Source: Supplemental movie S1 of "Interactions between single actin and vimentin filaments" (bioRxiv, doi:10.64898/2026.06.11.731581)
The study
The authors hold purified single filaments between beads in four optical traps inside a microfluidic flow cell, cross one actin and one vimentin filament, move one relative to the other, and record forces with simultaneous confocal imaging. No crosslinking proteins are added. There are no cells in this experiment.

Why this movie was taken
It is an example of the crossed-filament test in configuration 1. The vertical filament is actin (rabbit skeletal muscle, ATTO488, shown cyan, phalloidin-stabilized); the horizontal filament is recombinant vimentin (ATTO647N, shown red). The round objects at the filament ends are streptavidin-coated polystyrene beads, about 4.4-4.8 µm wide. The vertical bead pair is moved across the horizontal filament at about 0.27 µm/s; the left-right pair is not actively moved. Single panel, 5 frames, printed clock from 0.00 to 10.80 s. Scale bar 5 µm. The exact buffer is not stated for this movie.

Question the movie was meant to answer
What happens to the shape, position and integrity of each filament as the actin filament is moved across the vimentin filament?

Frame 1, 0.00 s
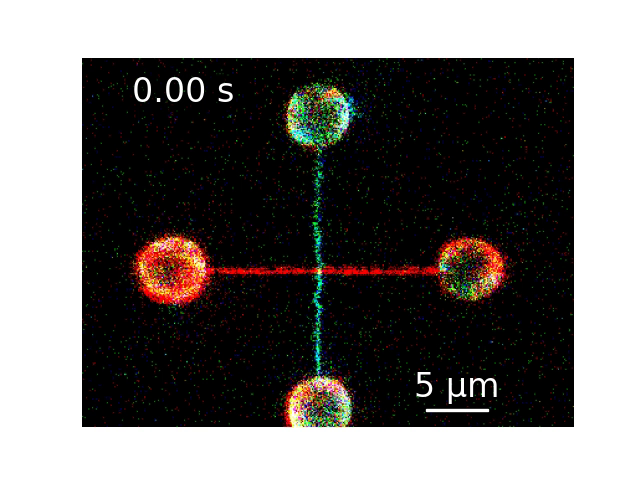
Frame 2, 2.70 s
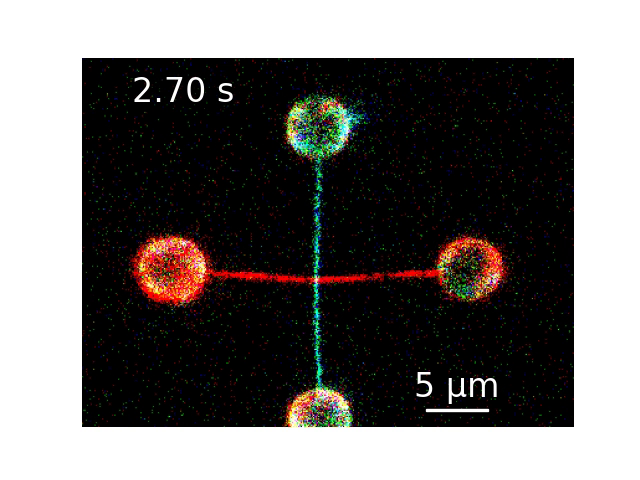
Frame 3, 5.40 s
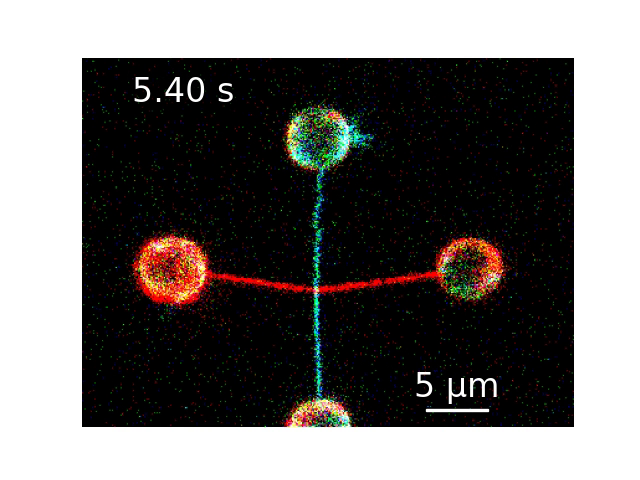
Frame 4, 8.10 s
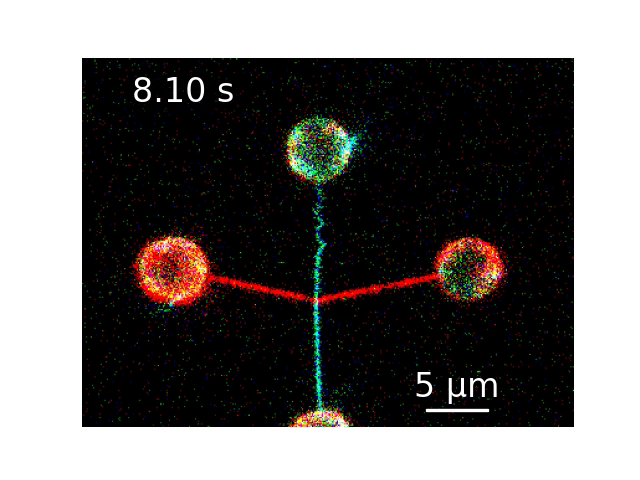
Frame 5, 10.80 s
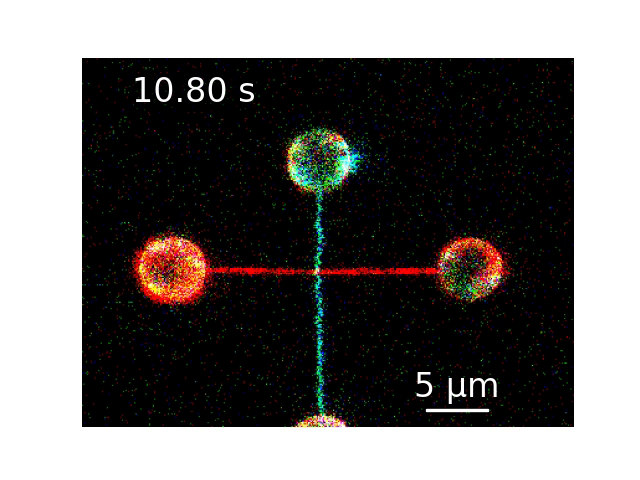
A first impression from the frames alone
After release, actin crosses vimentin with almost no residual drag. Seen: at 10.80 s the filaments still overlap in projection, actin's beads have advanced about 0.9 µm since the previous frame, and vimentin's remaining deflection is at most about a pixel (about 0.1 µm) against about 1.9 µm before. Inference: if the filaments still touch and actin is still moving, sliding friction is only a few percent of the load held earlier. The coupling then looks all-or-none, which favours discrete, sparse bonds over continuous friction. The absence of a new V also means no load-bearing link had re-formed by this frame.

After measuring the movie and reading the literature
Vimentin springs straight after actin bond breaks
When the actin-vimentin contact breaks, vimentin is nearly straight again in the next picture, but in this movie the moving beads had probably just stopped, so the frame cannot show how easily the two filaments slide past each other.

First, what goes against the finding. Its friction claim requires actin to be moving against vimentin in the last frame, and in this movie it probably was not. The top bead kept its usual step (11.3 px) but the bottom bead, scanned later, moved only 5.5 px after three steps of about 11. Bead recoil should lengthen that step. The reversals in S2 and S3 show the same mismatch. Assuming a top-to-bottom scan and the authors' 1 s pause, the stage stopped about 0.15 s before vimentin was imaged (95% -0.39 to +0.02 s). Contact in depth and the moment of rupture cannot be tested: there is no z-data and only one frame per 2.7 s.

What is seen is simple. Actin catches vimentin, pulls it into a V, and lets go. Arm slope falls from 0.209 to 0.014, or 1.93 to 0.13 µm over the visible arm. Nine S2 frames without an actin bridge give 0.006 ± 0.004 SD. The S1 value is higher than all nine, though z is only 1.8, so it is not clearly a load and not proven to be none.

Near-full recoil by the next frame occurs in 2 of 2 filmed releases in which both filaments stay intact, S1 and S3. In S3 both beads made full steps into the release frame, so there the stage was moving while actin was nearly straight: 1 of 2 releases. But that frame limits the remaining V only to below about 19% of the earlier one, and contact is again unproven. S2 has no clean release.

The paper already reports the core. Both filaments 'relax back to a straight appearance'; this very frame is printed as 'Interaction breaks'; force is plotted returning to about zero from about 21 pN. Stills in Figs 4b and S6a show further releases. The authors model a two-state bond, so 'all-or-none' is built in. Friction does not appear in the text search. The nearest paper opened, PMC8213705, shows the same build-up and fast drop for vimentin on microtubules.

Verdict: recoil confirmed and already published; bead advance only half right; friction of 'a few percent' not established by this frame; sparse discrete bonds plausible but untested by one release. The limit on residual deflection and the timing caveat are all that is added. The authors' force traces during post-rupture and non-binding strokes would be the right test.

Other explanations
1. Low friction while still touching and sliding: for it, S3 frame 3, where both beads made full steps into that frame (9.7 and 10.8 px), so the stage was moving; 1 of 2 releases. But the S3 interval only limits the residual V to below about 19% of the preceding one, and contact is not shown. Against it as a reading of S1: the stage had probably stopped. Perhaps 30% that filaments touched and slid in S1.
2. Filaments separated in depth on recoil: not testable; about as likely.
3. Weak re-formed bond or static friction in S1 frame 5: right direction, kink within about 4 px of actin, above all 9 baseline values but z=1.8; about 8%. A bond formed shortly before the stop would look the same.
4. Raster skew: a 2 px V spans roughly 15 ms at 2.7 s per 367 rows; too small.
5. Bead recoil explains the short bottom step: rejected. Release should lengthen it; after actin breaks in S2 it is +11.5 px.
6. Actin broke: rejected; it is continuous on both sides of the crossing.

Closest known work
Nearest opened: PMC8213705, vimentin crossed with microtubules in the same type of set-up. Same: force builds after bonding, ends in a fast drop, modelled as one two-state bond; about 1 pN resolution; few rebinding events under force. Differs: microtubule, not actin; no friction bound in the passages read. What is left as new here: only the image-based limit on residual deflection and the stroke-timing caveat, neither a biological finding. The vimentin-vimentin PNAS 2021 paper cited by the source was not found. Searches on filament friction gave nothing on actin-vimentin sliding; those hits were not opened.

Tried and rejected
Within-frame bootstrap made the frame-5 V look significant (0.11-0.16 µm); the S2 baseline is itself biased positive and spread widely, so a 'residual drag' claim was dropped, though frame 5 lies above all 9 baseline values. Line, V and parabola fits to frame 5 gave RSS 11.5, 3.6, 4.2: a kink is only weakly preferred to a smooth bow. Actin brightness as a tension proxy (above vs below: 621 vs 897 in frame 4, 752 vs 814 in frame 5) suggests unloading, but frame 1 was also asymmetric (548 vs 817), so it was not used. My first estimate that the stop fell either side of the vimentin scan was replaced by the a check calculation. The S2 top-bead turn step differs by method (about +5 by edges in a check, +7.7); both were covered in a check. S3 slopes are noisy (frames 4-7: -0.012, -0.006, 0.011, 0.005; frames 4 and 5 have intervals that exclude zero, negative sign). A check failed and a check used a wrong scale; slopes were unaffected.

